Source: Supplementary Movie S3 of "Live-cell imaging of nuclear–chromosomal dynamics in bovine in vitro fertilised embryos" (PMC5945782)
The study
The authors inject in vitro fertilised bovine eggs with mRNAs for fluorescent chromatin and microtubule markers and film them by confocal microscopy for about eight days. Lipid-rich, dark cytoplasm hides the nuclei in ordinary light microscopy.

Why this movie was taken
It shows an embryo treated with 0.04 μM okadaic acid, an inhibitor of protein phosphatases type 1 and 2. The movie legend says treatment was during in vitro culture; the main text mentions oocyte maturation. The lower panel shows histone H2B-mCherry (nuclei/chromosomes) in grey; the microtubule marker is not shown. The upper panel appears to be a transmitted-light view of the same embryo; the legend does not describe it. Imaging was three-dimensional (31 slices over 150 μm), every 10 min, at 38.5 °C. The printed clock runs from 25:00 to 193:00, apparently hours:minutes; its zero point is not stated. Many file frames are repeats (about 337 distinct of 1009). The scale bar length is not given.

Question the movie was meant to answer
How do the chromatin and the embryo as a whole behave over days of culture under okadaic acid treatment?

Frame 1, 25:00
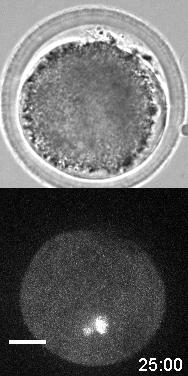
The system is a single bovine egg, fertilised in vitro, still one undivided cell inside its zona pellucida. Its cytoplasm is packed with lipid droplets that darken it in transmitted light, so H2B-mCherry translated from injected mRNA is needed to reveal chromatin. Normally the sperm and egg genomes form two pronuclei, replicate, condense and share a first mitotic spindle, and cleavages then build a blastocyst over about a week. Kinases such as CDK1 drive entry into each division, while PP1 and PP2A remove those phosphates so chromosomes can separate and decondense and nuclei can reform. Okadaic acid blocks these phosphatases, so the experiment asks whether chromatin cycling and cleavage can stay coordinated; 0.04 μM probably inhibits PP2A more than PP1.

At 25:00 the cell has no cleavage furrow, and its surface has drawn back from part of the zona, leaving a perivitelline space with small fragments. Much H2B is still spread through the cytoplasm, the rest concentrated in one large and one smaller neighbouring mass, off-centre. These could be unequal pronuclei or partly condensed chromatin; if the image is a projection, the smaller could even be a polar body lying over the egg. Neither shows a clear nuclear outline, so the cell-cycle stage remains open.

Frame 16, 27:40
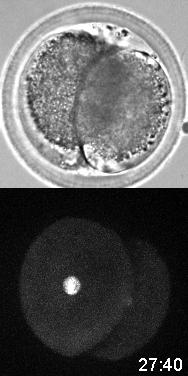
The zygote has completed its first mitosis and cleaved into two cells, so okadaic acid has not blocked mitotic entry, chromosome separation or cytokinesis here. The two H2B masses came together within about 40 minutes into one clumpy cluster, best explained as the two parental genomes condensing and joining on a spindle; this makes the polar-body reading of the smaller mass unlikely. The cluster stayed together for about an hour, then separated by 27:00 into two compact masses, while the cell was still undivided. By 27:40 a cleavage boundary separates the blastomeres, fitting a contractile actomyosin ring guided by the spindle.

One blastomere now has a rounded, larger H2B body, consistent with chromatin decondensing into a nucleus. Enough phosphatase activity probably remains for mitotic exit. The other shows only a faint spot near the boundary: its nucleus may lie deeper behind light-scattering lipid, or chromatin may have been unequally shared. The unequal anaphase masses leave both possible.

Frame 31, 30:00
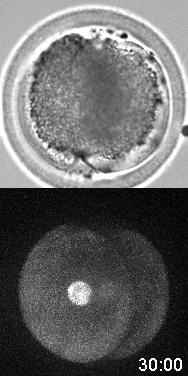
The embryo has entered interphase of the second cell cycle, and its clearly visible blastomere is building a full nucleus. From 27:40 to 30:00 the H2B body widens by about 40%, fastest in the first 40 minutes, and its contrast with the cytoplasm falls as chromatin decondenses and the nucleus imports protein through its newly formed envelope. This strengthens the case that enough phosphatase activity survives 0.04 μM okadaic acid to reverse mitotic phosphorylation. DNA replication probably follows, but H2B cannot show it. Each frame appears scaled to its brightest chromatin, so the rising cytoplasmic haze probably reflects the spreading of nuclear H2B and is no evidence for new mRNA translation.

In place of the faint spot at the boundary, a broad, weak glow emerges beside the bright nucleus by 29:40. It favours a sister nucleus swelling deeper in the lipid-rich cytoplasm, but unequal chromatin sharing remains possible. The blastomeres shift and press together, blurring their boundary in transmitted light; their two overlapping outlines persist in H2B, arguing against furrow regression.

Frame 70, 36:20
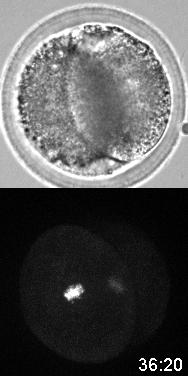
Both blastomeres have now entered their second mitosis, almost in step, about nine hours after the first anaphase. Until 35:20 the clear nucleus kept swelling, its diameter growing by roughly a fifth, as expected for continued nuclear import and probably DNA replication. Its H2B then turned coarsely mottled at 36:00, possibly early condensation, and by 36:20 the round nucleus has given way to a compact, irregular bar. This fits CDK1-driven condensation, nuclear envelope breakdown and chromosomes gathering on a spindle near metaphase, although the spindle itself is not shown. The much darker cytoplasm is probably largely display rescaling to the dense chromatin.

The sister's diffuse glow condensed in parallel into a faint, elongated mass, so it was a real nucleus, probably dimmed by depth; equal chromatin sharing remains unproven. Paired condensation argues against isolated pyknosis. PP2A inhibition can hasten mitotic entry, but this interval is close to usual bovine timing: the same study's untreated embryo took about ten hours over the same step. Chromosome separation, the more phosphatase-dependent step, has not yet occurred.

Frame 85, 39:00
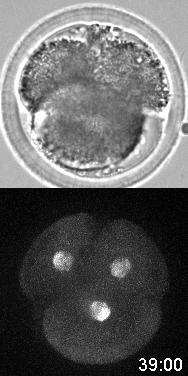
Both blastomeres have completed their second mitosis, and the embryo has re-entered interphase, probably as four cells. Chromosomes aligned into tight metaphase plates by 37:00, implying working spindles. The sister blastomere began anaphase first, its plate split by 37:20; the clearer cell followed by 37:40 with two compact, similar masses and no visible lagging chromatin. Loss of cohesion through APC/C and separase would explain this abrupt separation after slower alignment.

By 38:20 three cleaved blastomeres hold round nuclei, which then swell slightly and dim. Envelope reassembly and decondensation thus still follow anaphase within about 40 minutes, so enough PP1/PP2A activity probably remains for this second exit. The two plates lay crosswise, favouring a tetrahedral arrangement with the fourth cell underneath; the sister's very faint second anaphase mass and a weak glow beside the brightest nucleus support this. The sister's visible daughter nucleus now matches one from the other blastomere in size and brightness, so depth, rather than grossly unequal chromatin sharing, probably explains its earlier dimness.

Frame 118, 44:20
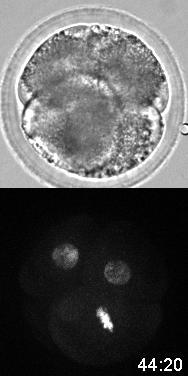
The four-cell embryo has finished another interphase, and one blastomere has entered the third mitosis ahead of the others. Its nucleus was coarsely mottled with a bright rim at 43:40, probably prophase chromatin against the envelope. By 44:20 its H2B forms a dense plate, so condensation, envelope breakdown and chromosome alignment took about 40 minutes. Two other nuclei have widened by roughly a quarter and remain round, one increasingly patchy and perhaps next to condense. A weak fourth nucleus emerged beside the leading one by 42:20, strengthening the four-cell reading; its loss at 44:20 is probably display rescaling.

This cell reached mitosis about seven hours after the last anaphase, sooner than in the previous cycle. That is not in itself a sign of PP2A inhibition advancing CDK1 activation, because the same study's untreated embryo shortened its cycle too, from about 11.5 hours between the first two anaphases to about 8.5 for the next. The blastomeres shift and fill more of the zona, while smooth, clear flank bulges may be lipid-poor margins of the underlying cell or blebs. Anaphase has not begun.

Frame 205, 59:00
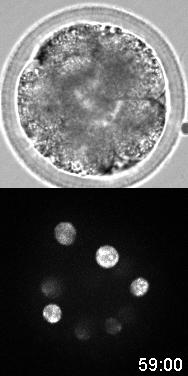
The embryo has finished its third cleavage round, and its blastomeres have now fallen out of step. The leading cell separated its chromosomes at 45:00 and two others followed at 46:00–46:20. By 47:00 seven small, round nuclei are visible, probably with an eighth hidden deeper, so all four cells apparently divided. Their nuclei then swelled through interphase.

By 54:20 two neighbouring nuclei, apparently both daughters of the leading cell, had coarsely patchy chromatin, one with clumps against its rim, as in prophase. One formed a compact plate by 55:00; the other's chromosomes stayed ragged until 55:40. By 56:20–56:40 each had split into a pair of compact masses, as in anaphase. At 59:00 these have become round nuclei, smaller than the undivided ones, suggesting about ten nuclei. Alignment and mitotic exit therefore still work under okadaic acid, with no visible chromatin bridges.

These two cells took about eleven hours from anaphase to anaphase, so the earlier shortening does not persist. The other nuclei remain in interphase. Bovine embryos normally pause around genome activation, usually after the third cleavage and sometimes after the fourth (PMC10036495), so this spread between lineages need not be a drug effect.

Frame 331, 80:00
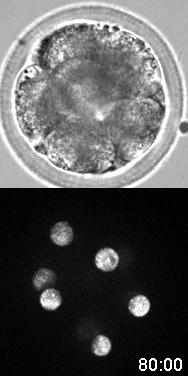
The embryo has stopped cleaving for now: its visible blastomeres spend these 21 hours in interphase. The six clear nuclei stay round and separate, no condensed plates or paired masses are seen, and no lasting new nuclei suggest a missed division. The smaller, recently formed nuclei widen by roughly 10–15%, probably through continued import, while the larger undivided ones barely grow. Chromatin patchiness varies without leading to mitosis, so mottling alone is a weak sign of prophase.

The undivided cells have now gone over 30 hours since their last cleavage. Such a pause is expected around bovine genome activation: embryos that become blastocysts wait about 45 hours after the third cleavage (PMC10036495), and the same study's untreated embryo shows the same visible nuclei in interphase over these hours. The pause is therefore no evidence of a phosphatase effect. Nuclear fragmentation or shrinkage is absent, which argues against widespread death.

The blastomeres still rearrange: one dim daughter nucleus moves outward and brightens, probably reaching a shallower position. Cell margins remain scalloped, without compaction, and small clear vesicles now sit in one cleft, possibly blebs or cytoplasmic fragments.

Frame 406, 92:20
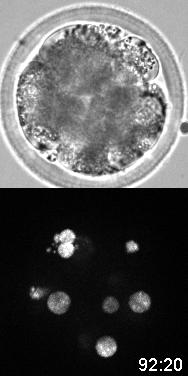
The embryo resumes division after its long pause, but the first chromosomes seen clearly are handled badly. A large nucleus undivided since about 46:00 is patchy by 86:20, clumped with a bright rim by 88:00, and a compact mitotic mass at 88:20. Over the next two hours its chromosomes spread and regroup as a ragged band longer than the nucleus, never a tight plate. At 91:00 two groups pull apart with strands trailing between them, so anaphase comes about 2 h 40 min after condensation, against roughly an hour in earlier mitoses. By 92:20 its two daughters are closely apposed, bright bodies surrounded by small dots, probably micronuclei from lagging chromosomes. PP2A normally helps stabilise kinetochore attachments and protect centromeric cohesion, so its inhibition could contribute, although cleavage embryos also make such errors without drugs.

Three deeper blastomeres of the same generation join in. One condenses at 88:20 and gives two small round nuclei by 91:20; another has split into two compact masses by 92:00; a third, at the flank, is still a clumped mitotic mass. A pause of 42–45 hours is near the usual length (PMC10036495). The three large nuclei still in interphase come from the two cells that divided at 56:20–56:40.

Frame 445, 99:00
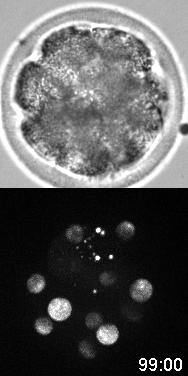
The embryo splits into two fates: some blastomeres divide cleanly while the pair of nuclei with micronuclei breaks down. The fragmented mass at one flank was mitotic, separating into two groups at 93:00 that soon round into nuclei. The large nucleus beside the micronucleated pair, undivided since about 46:00, has a bright rim at 92:40, condenses by 93:00, splits by 94:00 and forms round nuclei by about 95:00. The compact mass near the upper margin was already an anaphase daughter and simply rounds up. Mitotic exit thus still works in these cells.

The two abnormal bodies move apart, with small chromatin dots between them. By 97:00 one has vanished, leaving dots and a faint H2B haze, and by 97:20 the other follows. A broad rounded haze then surrounds both sets of dots, so they may share one cytoplasm after failed cytokinesis, or lie in two overlapping cells. Near-simultaneous loss suggests envelope breakdown or rupture spilling soluble H2B, only six hours after their anaphase. A thin thread crosses this region from 97:40 to 98:20, and only scattered, very bright dots remain at 99:00. This could be premature, disorganised mitosis or apoptotic fragmentation. Missegregation is the likely trigger; okadaic acid's contribution remains unproven. The three large nuclei stay in interphase.

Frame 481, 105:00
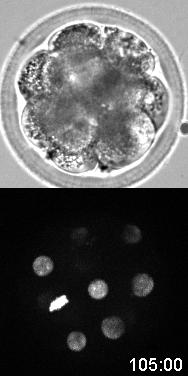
One of the three large interphase nuclei has now entered the fifth mitosis of its lineage, about 48 hours after its last division at 56:20. It turns patchy by 103:40 and has bright clumps and a sharp rim at 104:00, fitting prophase chromatin condensing against the envelope. By 104:20 it is a compact mass, and by 105:00 a straight plate with no visible stray chromosomes, so this cell can still align its chromosomes after a very long interphase. In other bovine embryos a pause that falls after the fourth cleavage, as here, lasts even longer, about 58 hours (PMC10036495), so the delay itself is not abnormal. Anaphase has not begun, and the other two large nuclei stay in interphase.

In the failed cells, the bright chromatin dots persist to 100:20, but by 100:40 only dim, fuzzy clusters remain. This favours scattered chromosomes decondensing into micronuclei as a disorganised mitosis ended, over apoptotic condensation, although the embryo also shifts then, so the dots may lie deeper. The smaller, recently formed nuclei swell slightly, and the lobed blastomeres remain uncompacted.

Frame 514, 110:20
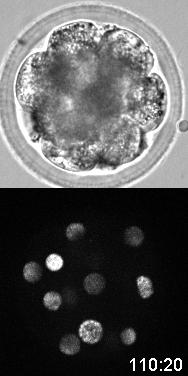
The first of the long-paused cells completes nuclear division, and its relatives follow it into mitosis, so their pause of about 50 hours was not permanent arrest. Its plate has split into two compact masses by 105:40, and both are round nuclei by 107:00, with no visible bridge or stray chromatin. Rapid separation and decondensation again suggest enough phosphatase activity for mitotic exit, although no furrow is resolved in transmitted light.

A deep, dim nucleus beside the lower one turns patchy by 106:40–107:40, splits into two compact bodies by 108:00, and leaves a small round nucleus with a fainter partner. It is probably the sister of the flank cell. The large flank nucleus condenses by 109:20, becomes a spiky cluster at 109:40, and contracts to an irregular elongated mass by 110:20, fitting envelope breakdown and prometaphase chromosomes gathering on a spindle. The third, lower nucleus is coarsely granular with a bright rim but still round, probably in prophase.

All four appear to descend from the two sister cells that divided at 56:20–56:40, so their close timing may reflect a shared inherited clock, although genome activation or CDK1 activity is not measured. The embryo remains uncompacted.

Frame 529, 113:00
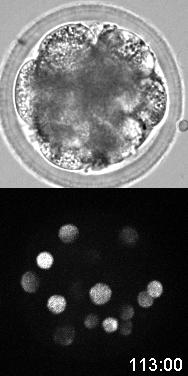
The last two of the four long-paused relatives complete nuclear division, so this lineage has resolved its pause with apparently clean segregation. The flank cell's irregular mass has split into two small bodies by 110:40, and both are round by 111:00, so anaphase took place soon after 110:20.

In the lower cell the smooth nuclear rim has gone by 110:40, leaving thick, separate chromatin clumps at 111:00, which fits envelope breakdown and prometaphase. By 111:40 they draw into a rounder, tighter cluster, probably chromosomes congressing on a spindle, perhaps viewed along its axis. By 112:00 two compact masses have separated, and by 113:00 both are round. One is dimmer, probably because it lies deeper. With no visible bridges or micronuclei, attachments and mitotic exit still appear workable under okadaic acid, and envelope breakdown to anaphase took only about 80 minutes.

About thirteen nuclei are now clear. The large central nucleus brightens without widening or condensing, probably from moving shallower, and a faint neighbour emerges similarly. A new marginal notch near the last division could be its cleavage furrow. Clefts still separate the cells, so compaction is not established.

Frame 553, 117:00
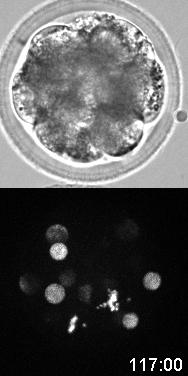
Two more blastomeres enter mitosis, but neither has completed anaphase, and chromosome alignment is now visibly faulty. They are probably sisters, the daughters of a deep cell that divided near 91:00, so their cycle lasted about 24 hours. The central nucleus develops a bright rim by 114:20 and peripheral clumps around a hollow centre by 115:00, as in prophase. By 115:40 it is a compact mass with stray dots, which loosens by 116:20 into scattered clumps. At 117:00 these form a ragged band with outlying chromatin. This fits failed congression or loss of alignment, though chromosome breakage or early separation of sister chromatids is also possible.

The lower blastomere condenses by 114:40 and forms a plate by 115:00, earlier than the central cell. The plate is still unsplit two hours later, tighter but with one detached dot. Most earlier plates split within about an hour, so unattached chromosomes are probably sustaining the spindle checkpoint. Impaired PP2A-dependent attachment or cohesion could contribute; two sisters failing together also allows a defect inherited from their mother.

Other clear nuclei stay round; several fade, probably through depth and display rescaling, and clefts persist without clear compaction.

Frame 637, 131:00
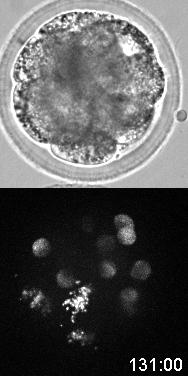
Three faulty mitoses now end in chromatin dispersal, while at least one neighbour divides cleanly. By 119:00 the ragged central chromosomes have drawn back into a bar, so their first scattering was partly reversible and spindle forces probably still acted. The lower plate, aligned since 115:00, stays compact until 120:40, loosens into a fuzzy mass at 121:00 and is spread dots at 121:40; a mottled cluster by 123:20 suggests decondensing micronuclei. A flank cell has a plate by 118:20 and two small groups at 119:40, but only dots and clumps follow, so any anaphase failed.

The central chromosomes realign at 121:00, shorten to a compact mass with satellites by 126:20, and have become dozens of bright dots by 127:00, still condensed at 131:00. This follows about 11 hours in mitosis. In human cells long metaphase arrest scatters chromosomes through uneven loss of cohesion (PMC3149067), which PP2A inhibition could worsen; mitotic death also fits, and H2B alone cannot decide.

An upper blastomere condenses by 117:20, separates by 119:00 and forms two round nuclei by 119:40. About nine nuclei stay round at the end, so damage is confined to particular cells. Blastomeres fit together more closely, but notches leave compaction unproven and no cavity has formed.

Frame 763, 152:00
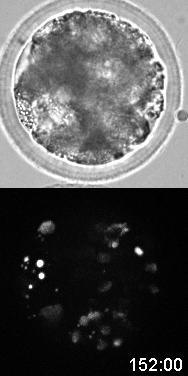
Chromatin damage spreads from a few blastomeres to most of the embryo, and death now joins faulty mitosis. The dispersed dots stay condensed and scattered through about 142:00. By 144:00–148:20, lobed small bodies lie in the lower region, fitting mitotic exit without proper segregation and envelopes forming around separate chromosome groups, although shifting cells prevent lineage tracing.

Division has not failed everywhere: one central nucleus condenses at 135:20, separates into two compact masses by 137:00 and gives a pair of round nuclei by 139:00. Another blastomere condenses at 143:40 and holds a bar-like plate with stray dots until about 146:20, but a ring of clumps replaces it by 147:00 and ragged chromatin persists at 152:00, suggesting another failed alignment. Along the opposite flank, smooth, intensely bright spheres with smaller satellites appear from about 146:20 and persist for over five hours. This favours pyknosis and apoptotic fragmentation over mitosis, though no caspase or membrane marker confirms it.

Few large round nuclei remain; the others look small, irregular or dim, partly because of display scaling. Granular, vesicle-like fragments line the margin, and no blastocyst cavity has formed. The same study's untreated embryo also has a few condensed bodies by this age, but most of its nuclei are round, so the extent of damage here is unusual.

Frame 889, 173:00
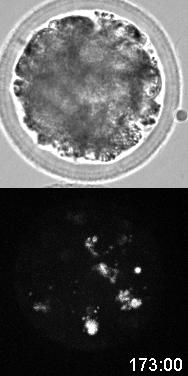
The embryo is now degenerating as a whole rather than losing single cells, with almost no normal interphase nuclei left and no blastocyst. The intensely bright chromatin spheres stay unchanged to 155:40, and another pair persists from about 164:00 to 170:00. Such stable, smooth condensation strengthens the pyknosis reading. Elsewhere, lobed or clustered nuclei persist from 159:00 to 166:00, probably micronucleated products of failed mitoses. A few round nuclei remain, one still bright at 171:20, but by 173:00 only ragged clumps, scattered dots and one compact sphere are clear. Some clumps could be disordered mitoses, but no normal plate or separated sister pair is evident.

At 155:20 a flank region around a large dim nucleus is swollen and clear, then shrinks back by 159:00. It may be a blastomere taking up water as its membrane fails; a transient fluid pocket is possible, but no lasting cavity or epithelium follows. The margin breaks into granular blebs and draws back from the zona, fitting cell fragmentation. The same study's untreated embryo had dozens of round nuclei and fluid spaces by about 168:00, so culture and imaging alone need not end this way, although one embryo cannot prove a drug effect.

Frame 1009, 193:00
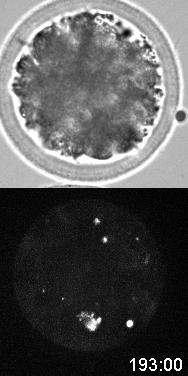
The embryo ends the eight-day culture without forming a blastocyst, its recognisable chromatin reduced to a few remnants. A string of loose clumps crosses the centre at 176:20, then shortens toward one flank, where four compact spheres stand in a row at 183:00. Its chromatin may have rounded up into these spheres, fitting the continuing pyknosis and apoptotic fragmentation, though loss or movement deeper is possible.

In the lower region, a dim cluster of rounded lobes at 189:40 gives way to a ragged, bright clump by 193:00. This could be a micronucleated cell condensing for another abnormal mitosis, or a dying one; display rescaling, suggested by the brighter background haze, exaggerates its intensity. Lobes still bulge and retract at the margin, so some cortical contractility probably survives. The zona stays thick, without the thinning an expanding cavity would cause.

The study's untreated, normally cleaving embryo had by contrast become an expanded blastocyst with a thin zona by this clock time. Here early cleavages worked under okadaic acid; chromosome alignment and segregation failed later, before widespread death. That order fits cumulative aneuploidy, phosphatase inhibition or both, and one embryo of each kind cannot separate them.

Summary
A bovine embryo cleaves by alternating kinase-driven chromosome condensation with phosphatase-dependent mitotic exit; H2B-mCherry reveals the chromatin that lipid hides. Under okadaic acid, this zygote segregated its chromosomes by 27:00 and had cleaved by 27:40. Its two blastomeres divided almost together at 37:20–38:20, probably giving four cells, and the third round probably gave eight by 47:00. Nuclei reformed within about 40 minutes of anaphase, so phosphatase activity probably remained sufficient for early mitotic exit.

Two sister cells divided again at 56:20–56:40; visible nuclei then paused until 88:20. Such a pause is normal in cattle. When division resumed, one cell took over two hours to reach a ragged anaphase at 91:00, and its micronucleated daughters collapsed into dots by 99:00. The daughters of the two early-dividing cells divided cleanly (105:40–112:00), but two other cells failed to complete mitosis from 115:00, one dispersing at 121:40 and the other at 127:00. From about 146:20, smooth, condensed spheres suggested pyknosis. The embryo fragmented, with no blastocyst at 193:00.

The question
The movie answers this clearly as a description of one embryo, but only partly as a test of okadaic acid. Early chromatin cycling works: one zygote at 25:00 gives round, separate nuclei at 39:00. Later, chromosome behaviour becomes unreliable: scattered dots lie among intact nuclei at 99:00, and ragged, stray chromosomes at 117:00. The embryo never shows clear compaction or a cavity. The same study's untreated embryo kept similar timing through the pause, showed no comparable scattering in the frames examined, and was an expanded blastocyst by 191:40. That places the difference in later mitoses, not in the pause. However, that embryo was chosen for normal cleavage, and untreated embryos often arrest too. Without a treated and untreated group, a spindle signal or a confirmed treatment window, the movie cannot say whether phosphatase inhibition or spontaneous aneuploidy caused the decline.

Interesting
First, the lower plate stayed aligned from 115:00 to 120:40 before dispersing; the central chromosomes scattered, realigned at 121:00 and burst by 127:00. Checkpoint arrest followed by cohesion fatigue is plausible (PMC3149067). The delays are fairly certain, their cause is not. Imaging kinetochores and spindles, with brief checkpoint inhibition, would test this.

Second, success ran in families: the four cells of one lineage divided cleanly after about 50 hours, whereas two probable sisters failed together after about 24. Cells may differ in inherited damage, genome activation or phosphatase reserve. The contrast is clear, but dim nuclei were followed by eye and the numbers are small. A PP2A activity reporter and single-cell sequencing of tracked cells could separate these causes.

Third, two micronucleated bodies dissolved within about 20 minutes of each other near 97:00, only six hours after their anaphase, inside a broad H2B haze. They may share one cytoplasm and have entered mitosis prematurely; their dots became dim clusters by 100:40, perhaps micronuclei. My confidence is low to moderate. Membrane, lamin and nuclear-import reporters, with a caspase sensor, would distinguish failed cytokinesis, ruptured nuclei and apoptosis.

